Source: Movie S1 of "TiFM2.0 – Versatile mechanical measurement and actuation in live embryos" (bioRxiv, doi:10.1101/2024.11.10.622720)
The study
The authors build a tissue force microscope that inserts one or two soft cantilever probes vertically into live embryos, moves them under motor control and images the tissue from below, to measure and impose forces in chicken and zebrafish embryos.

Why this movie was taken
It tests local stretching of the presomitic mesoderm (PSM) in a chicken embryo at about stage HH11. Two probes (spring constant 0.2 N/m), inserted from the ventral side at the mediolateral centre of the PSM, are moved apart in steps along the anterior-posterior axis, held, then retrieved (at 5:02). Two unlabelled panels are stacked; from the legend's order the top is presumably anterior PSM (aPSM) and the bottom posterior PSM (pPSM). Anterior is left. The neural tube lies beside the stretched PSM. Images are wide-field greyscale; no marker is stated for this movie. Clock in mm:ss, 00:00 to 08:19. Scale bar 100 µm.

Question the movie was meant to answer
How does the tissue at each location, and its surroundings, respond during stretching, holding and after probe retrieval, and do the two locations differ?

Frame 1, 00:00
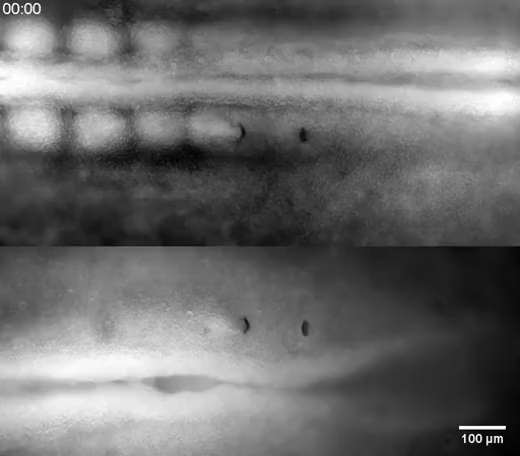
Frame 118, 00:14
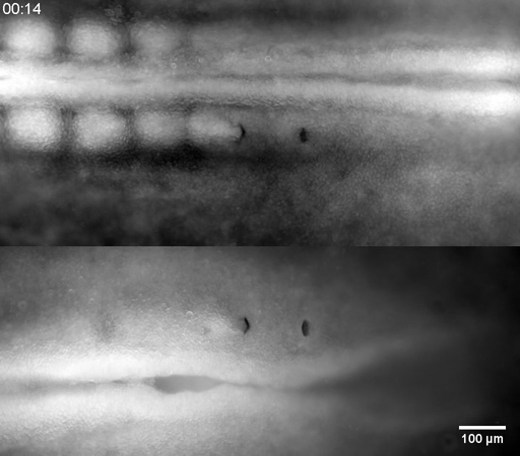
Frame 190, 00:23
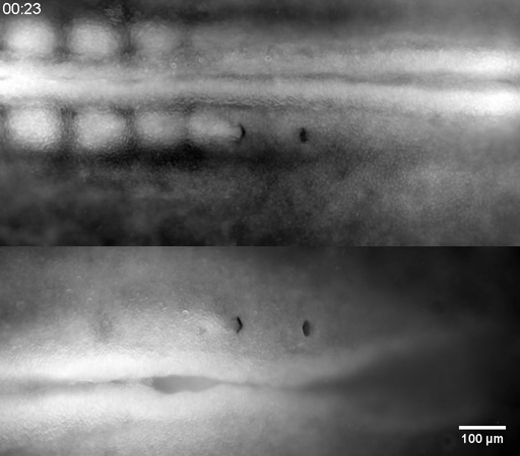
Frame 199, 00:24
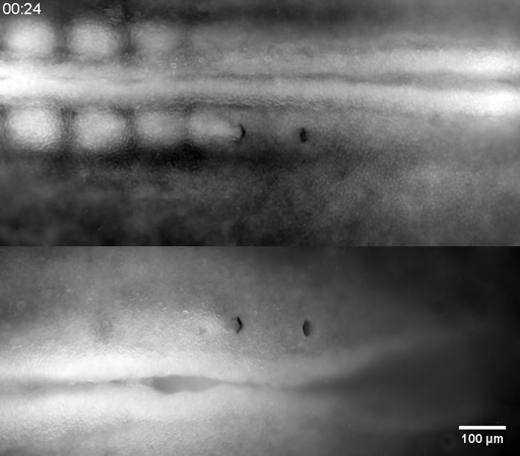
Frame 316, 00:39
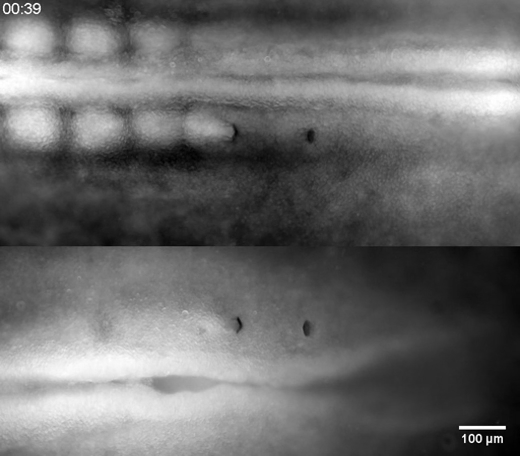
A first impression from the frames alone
The 'forming somite' may be partly a probe-made block: it is bright before any step, has no clear partner across the midline, and loses its contrast when the probe leaves. Seen: at 00:00 the probed side shows four bright blocks, while the unprobed side shows two clear ones and a faint third. The fourth block ends exactly at the anterior probe. After retrieval (05:02 to 05:28) it fades to a faint outline, so the two sides look much more alike, while the older somites regain contrast. In the pPSM, which has no somites, a similar bright patch lies ahead of the anterior probe at 00:00 and becomes diffuse after retrieval. Inference: insertion may already have compressed or lifted tissue ahead of each anterior probe, so the baseline is pre-strained and the block is a real prospective somite made conspicuous by squeezing. Alternatively the probe changes local light or focus. Somite pairs normally form nearly together, so a one-sided block needs explaining. The notes treat it as a forming somite and 00:00 as the starting configuration.

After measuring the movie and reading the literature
Bright "extra somite" is probably mostly probe lighting
In one filmed embryo, the bright block beside the stretching probe sits behind a normal segment border that has a partner across the midline, and its extra brightness is gone by the first sampled frame after the probe leaves although the tissue stays shortened, so most of it is probably probe-dependent lighting.

In the anterior panel a fourth bright block meets the anterior probe, while the other side seems to have only three. Did the probe make it? No frame precedes insertion, so the state at 00:00 cannot be tested directly; this is one embryo and one retrieval.

The brightness is real and present before any movement: the tissue just ahead of the probe is 15% brighter than the same level across the midline, and brightens at each step. It has gone by the first sampled frame after the probe leaves. The claim that it lacks a partner is wrong for its front border: the clefts lie at 185.2 and 185.4 px, and probed cleft contrast falls from 0.29 to about 0.19, near the unprobed 0.16. Its rear edge at 00:00 is the probe itself, so a complete paired somite is not shown.

Squeezing alone fits poorly. At retrieval the block loses 35% of its brightness while unprobed regions change by 3.5% or less, yet the cleft has recovered only about 41%. Block length is 57 px at rest, 41 in the hold and 39-41 afterwards: short, but no longer bright. Of four probes, both anterior ones have brighter tissue on their outer side (net log2 +0.84 and +0.17); the posterior ones, which also squeeze tissue, do not clearly (-0.01 and +0.04). That points to directional light. Methods describe angled gooseneck lamps, probe shadows and bright reflections, and in Movie S6 the field differs across a probe even in water.

Several results count the other way. The patch brightens as the block shortens. Stretched aPSM tissue between the probes darkens, and only about half of that reverses at once. In Movie S3 the outer patches rise with probe separation (r = 0.91 and 0.98), which density predicts as well as lighting, so I no longer use it as support. Movie S7 has a bright patch at the sending probe, but it is saturated. Movie S2 shows no clear halo. Fast drop-back of lifted tissue, or a brief cut at retrieval, cannot be excluded.

I put lighting as main cause at about 80% and compression at 15%; the optical route (reflection, guiding or shading) is untested. Fig. 2A shows the block and its loss without comment; Fig. S1 does not show this experiment. The nearest paper opened, TiFM1.0, notes side lighting and a probe shadow. The lesson is a caution: brightness beside this probe should not be read as tissue density or somite maturity.

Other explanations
1. Compression or lifting makes the tissue optically denser (about 15% as main cause; a minor share is quite possible). For: the three findings listed as 'against' above, and S3 is 54.7 px at frame 8 against 58.0 unprobed, although S2 is equal, 64.2 against 64.6. Against: block stays short after its brightness goes; squeezed tissue outside the posterior aPSM probe does not brighten. Fast elastic drop-back of lifted tissue within one sampled interval (about 0.9 s) is not excluded.

2. A one-sided or probe-made segment boundary (about 2%). Against: clefts pair to 0.2 px at 00:00 and have similar contrast after retrieval.

3. Focus change (minor). Unprobed-side sharpness 2.07 to 2.20; block sharpness 3.08 to 2.68, which partly follows its contrast.

4. Display or exposure change. Rejected as main cause: unprobed regions change by 3.5% or less.

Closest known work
Nearest: PMC10259510 (TiFM1.0; passages opened). Same: vertical cantilever in chick tissue, side LEDs because the head blocks overhead light, probe-tip shadow noted. Differs: no bright block beside a thin probe in the passages read; it reports cells accumulating ahead of a foil-tipped probe, a real compaction that counts for the rival, though over hours.

PMC7109633 (passages opened): whole-embryo strain makes elongated chick somites divide slowly; no inserted probe.

PMC11025740 (passages opened): chick somites 116-191 µm; the block is about 127 µm at 00:00 but ends at the probe.

One search for probe-lighting artefacts gave no close match. What is left as new: only the caution that the block in Fig. 2A is not evidence of density or somite maturity.

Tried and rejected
Global gain change (unprobed regions stable). Saturation (0.05% of pixels) and identical frames (none in the kept set). Unilateral boundary (clefts pair). Not used: posterior wound tracking (jumped to 344); S7 edge-halo correlation (halo saturated). Withdrawn as support: the S3 position correlation, because compression predicts the same sign. The hold does not discriminate either: block length (41-42 px) and brightness (157-161) are both nearly flat.

